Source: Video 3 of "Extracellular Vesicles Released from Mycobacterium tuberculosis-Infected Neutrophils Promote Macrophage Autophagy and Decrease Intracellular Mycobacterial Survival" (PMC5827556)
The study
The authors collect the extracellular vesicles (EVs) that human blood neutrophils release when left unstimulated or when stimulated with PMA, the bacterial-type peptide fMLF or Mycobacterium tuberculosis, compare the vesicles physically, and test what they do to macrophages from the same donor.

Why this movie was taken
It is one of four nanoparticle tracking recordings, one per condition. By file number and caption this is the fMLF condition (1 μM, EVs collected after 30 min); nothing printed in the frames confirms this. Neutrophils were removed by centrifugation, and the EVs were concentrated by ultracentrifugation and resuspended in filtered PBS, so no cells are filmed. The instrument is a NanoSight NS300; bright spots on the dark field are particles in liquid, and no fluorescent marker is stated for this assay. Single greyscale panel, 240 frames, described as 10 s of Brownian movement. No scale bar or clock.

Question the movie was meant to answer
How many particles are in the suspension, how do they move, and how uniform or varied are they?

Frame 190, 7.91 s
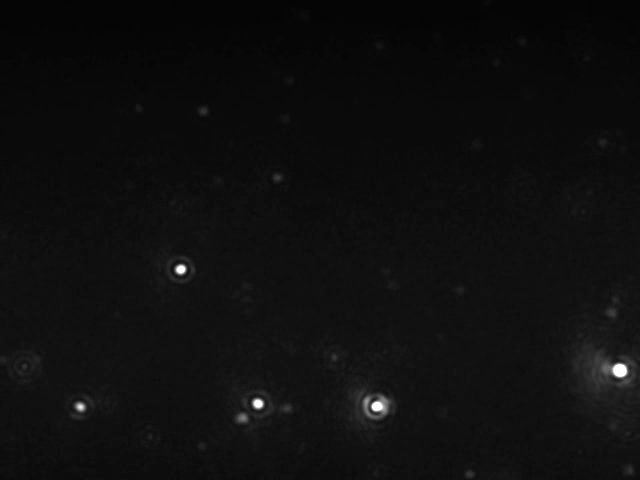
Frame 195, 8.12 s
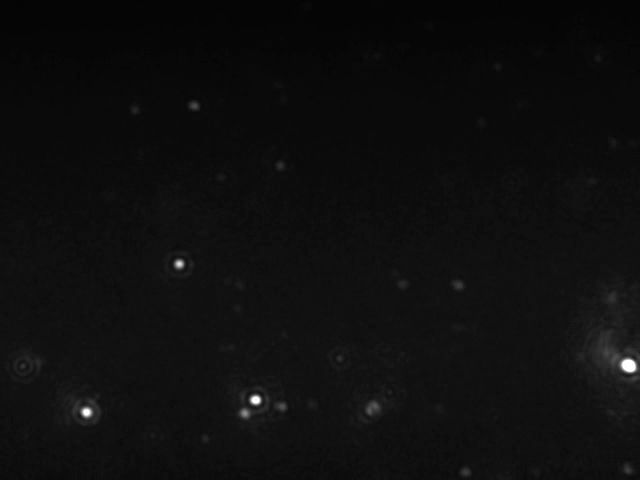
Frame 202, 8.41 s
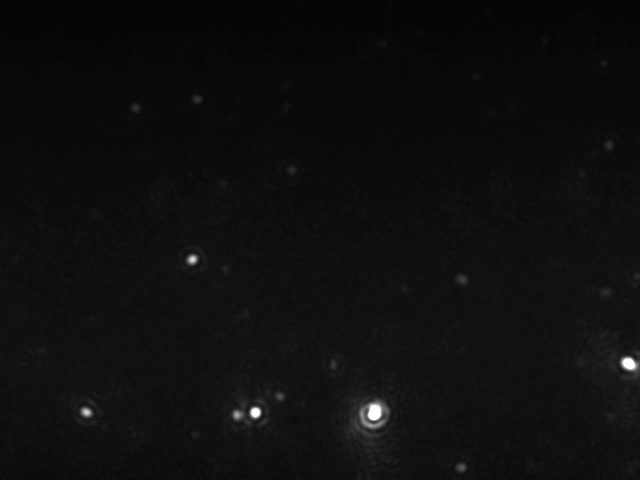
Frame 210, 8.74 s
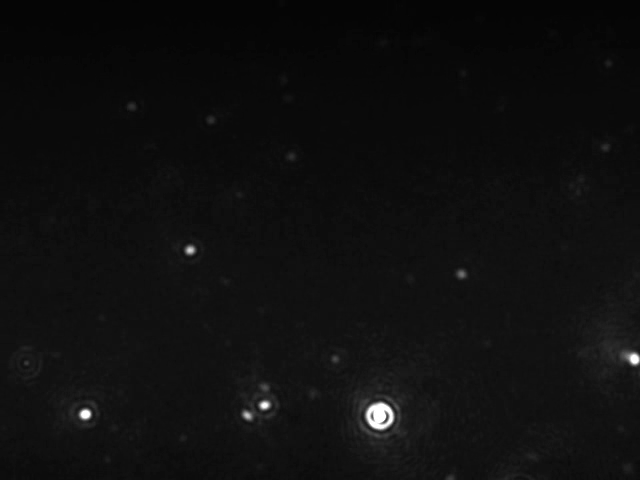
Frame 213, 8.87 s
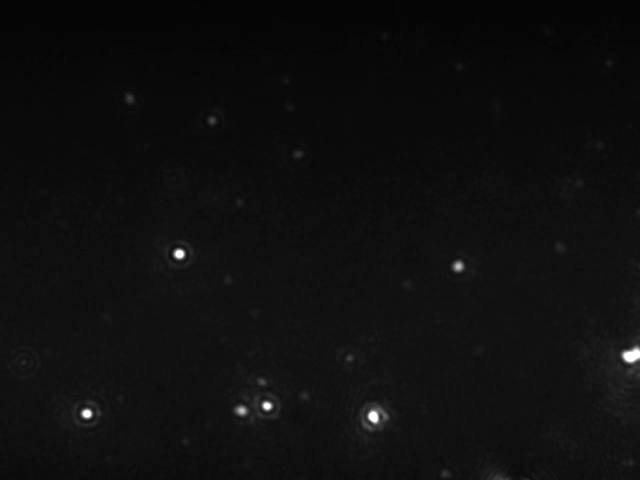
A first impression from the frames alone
A companion swings most of the way around the compact particle while staying in a narrow range of spacing. Seen: following the companion through the sampled frames, it lies roughly below the compact particle at 7.41-7.49 s, lower right at 7.70 s, to the right at 8.12 s, upper right at 8.41 s, above at 8.74 s, upper left at 9.12-9.41 s and left at 9.71-10.00 s. From 7.70 s on, the spacing in these frames varies less than twofold, although the compact particle itself moves more than one spacing. The notes read single intervals of this as brief chance passes. Taken over 2.3 s, the persistence suggests weak association at a distance: a flexible tether (membrane strand, DNA or protein), a shallow attraction, or slow hydrodynamic co-motion. The left companion, which does separate by 9.12 s, is a useful contrast. Inference: this could still be chance, because the pair was chosen after the fact, another faint particle is nearby, depth is unknown, and the notes report contact at 9.62 s and doubling at 9.79 s.

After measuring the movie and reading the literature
A circling vesicle companion, most likely by chance
In one pair of particles, a faint speck moves about two thirds of the way around a brighter one at a fairly steady distance for 2.3 seconds, but their steps show no sign of a link and chance neighbours among many drifting particles are the likeliest explanation.

What cannot be settled comes first. Whether the two particles are linked needs DNase, EDTA or protease treatment, 3D tracking or a longer recording, none available. What follows concerns one pair.

Seen. In the fMLF recording a faint particle (B) travels most of the way around a bright compact one (A) in the last 2.3 s. B can be followed from frame 120 to 240. In all 56 frames from 185 to 240 the spacing is 14-33 px, while the angle turns 224 degrees. A's own wandering supplies slightly more of the turn than B's. B would have been detected down to about 11 px, so the empty centre is not an artefact. It is 1 of 47 near pairs in four movies with this combination.

For chance. The pair's pooled steps are not positively correlated. Just before, it was 34-66 px apart. The left companion, offered as the unbound contrast, was equally confined for 32 frames and then left. Equally narrow windows occur in 21 of 1813 distant pairs and in one near pair each in Videos 2 and 4. Near pairs are not over-represented in any movie. Surrogates that break pair relations but keep time, mean place and shared drift give at least one equally narrow near pair in 15% of copies of this movie and 69% of four-movie sets.

Against chance. The exact band is rare in free simulations (under 0.5%). This movie has two narrow pairs sharing B (P=0.005), three near pairs with a small spacing ratio (P=0.04), and narrow spacing with a wide sweep in only 1.5% of surrogates. Across movies, step correlation along the line of centres is positive at lag 4 at 12-20 px (0.225, 29 pairs) and 35-60 px (0.076), but not at lag 1 nor at 20-35 px, where this pair mostly lies. That may reflect weak hydrodynamic coupling, flow gradients or selection of resolvable pairs; I did not separate them. The pair statistics were defined after the event.

A tether. A simulated 33 px tether favours the band but hardly the circling, and the observed large relative displacement is less likely with it than without (1.1% against 7.0%). By diffusion it would be several micrometres long (inference; no scale bar).

The paper uses these videos for concentration and shows fMLF vesicles aggregated in contact by TEM; the passages found contain no pair analysis. The observation is real; its tether, attraction and co-motion readings are not supported for this pair.

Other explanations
1. Flexible tether (DNA, membrane strand, protein), about 3%. For: the 14-33 px band occurs in 27% of simulations with a 33 px tether against 0.06% free; the limit was fitted to the data, so this is inflated. Against: no positive pooled step correlation in this pair, though simulated tethered and free ranges overlap and the test has little power in 56 frames. The pair was 34-66 px apart just before, so the link would have formed at a distance. A tether barely predicts the circling: band plus a 224 degree sweep in about 0.04% of tethered runs. The observed relative MSD at lag 16 (899 px2) is reached in 1.1% of tethered and 7.0% of free runs. A sweep >=224 degrees alone is likelier with a tether (15% against 8%). If vesicles are 100-400 nm, 33 px is roughly 3-7 micrometres by Stokes-Einstein (inference; no scale bar). 
2. Weak hydrodynamic or local-flow co-motion, about 5% as a real contributor to this pair. For: the positive pooled radial correlation at lag 4. Against: absent at lag 1 and in the 20-35 px bin; this pair's radial value is 0.05 at lag 1, 0.17 at lag 4, -0.19 at lag 8. Survivorship of resolvable pairs or flow gradients could give the pooled signal; not tested. 
3. Shallow attraction at distance, about 1%. For: the narrow spacing only. Against: no excess of near pairs in any of four movies; PBS screening leaves no known force over micrometres (established knowledge). 
4. Tracking swap, compression or diffraction-ring artefact, <1%: B is continuous and mostly outside A's ring. 
5. Shared drift: mean drift in Video 3 is (-0.01, -0.26) px per frame and cancels in the spacing. Different depths are compatible with chance and not excluded.

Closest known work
Nearest opened: PMC10444761 (keyword passages): hydrodynamic correlations of colloid pairs, averaged over many pairs; same kind of measurement on freely diffusing pairs, but a quasi-2D fluid and mostly at a few diameters. PMC5827556 (keyword passages and Figure 1): same sample, contact aggregation by TEM; no pair dynamics. PMC5824382 (keyword passages): proposes exosome-exosome dimers, with NTA and TEM; contact dimers, not distant circling. PMC3760643 (keyword passages): EV NTA protocol stating NTA cannot distinguish EV aggregates from large EVs; no pair analysis. PMC4451792 (keyword passages): cross-correlation of two optically trapped, magnetically coupled beads; shows what coupling looks like. Search abstracts only, not opened: PMC8478152 (laser-induced convection in NTA), PMC6187709 (tethered particle motion). Left as new: nothing established; only the untested possibility of a long link in one pair.

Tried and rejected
Max/min ratio as the sole criterion: 7-31% of free pairs pass. Step correlation as a decisive tether test: tethered and free ranges overlap for 56 frames. The negative slope of spacing change against spacing (-0.36 at lag 1) would fit a restoring force, but localisation noise and post-hoc bounds can also produce it, and no matched simulation was run; it is left as undecided. The first rotated-trajectory surrogate destroyed shared drift and used coarser windows; a check replaces it. Video 2's narrow pair was not found in the crop viewed and stands on tracking only. Ring size as a depth test failed because A is clipped. First script failed on a missing module. Correction to my first draft: the far-pair count is 21 of 1813, not '17 to 21'.

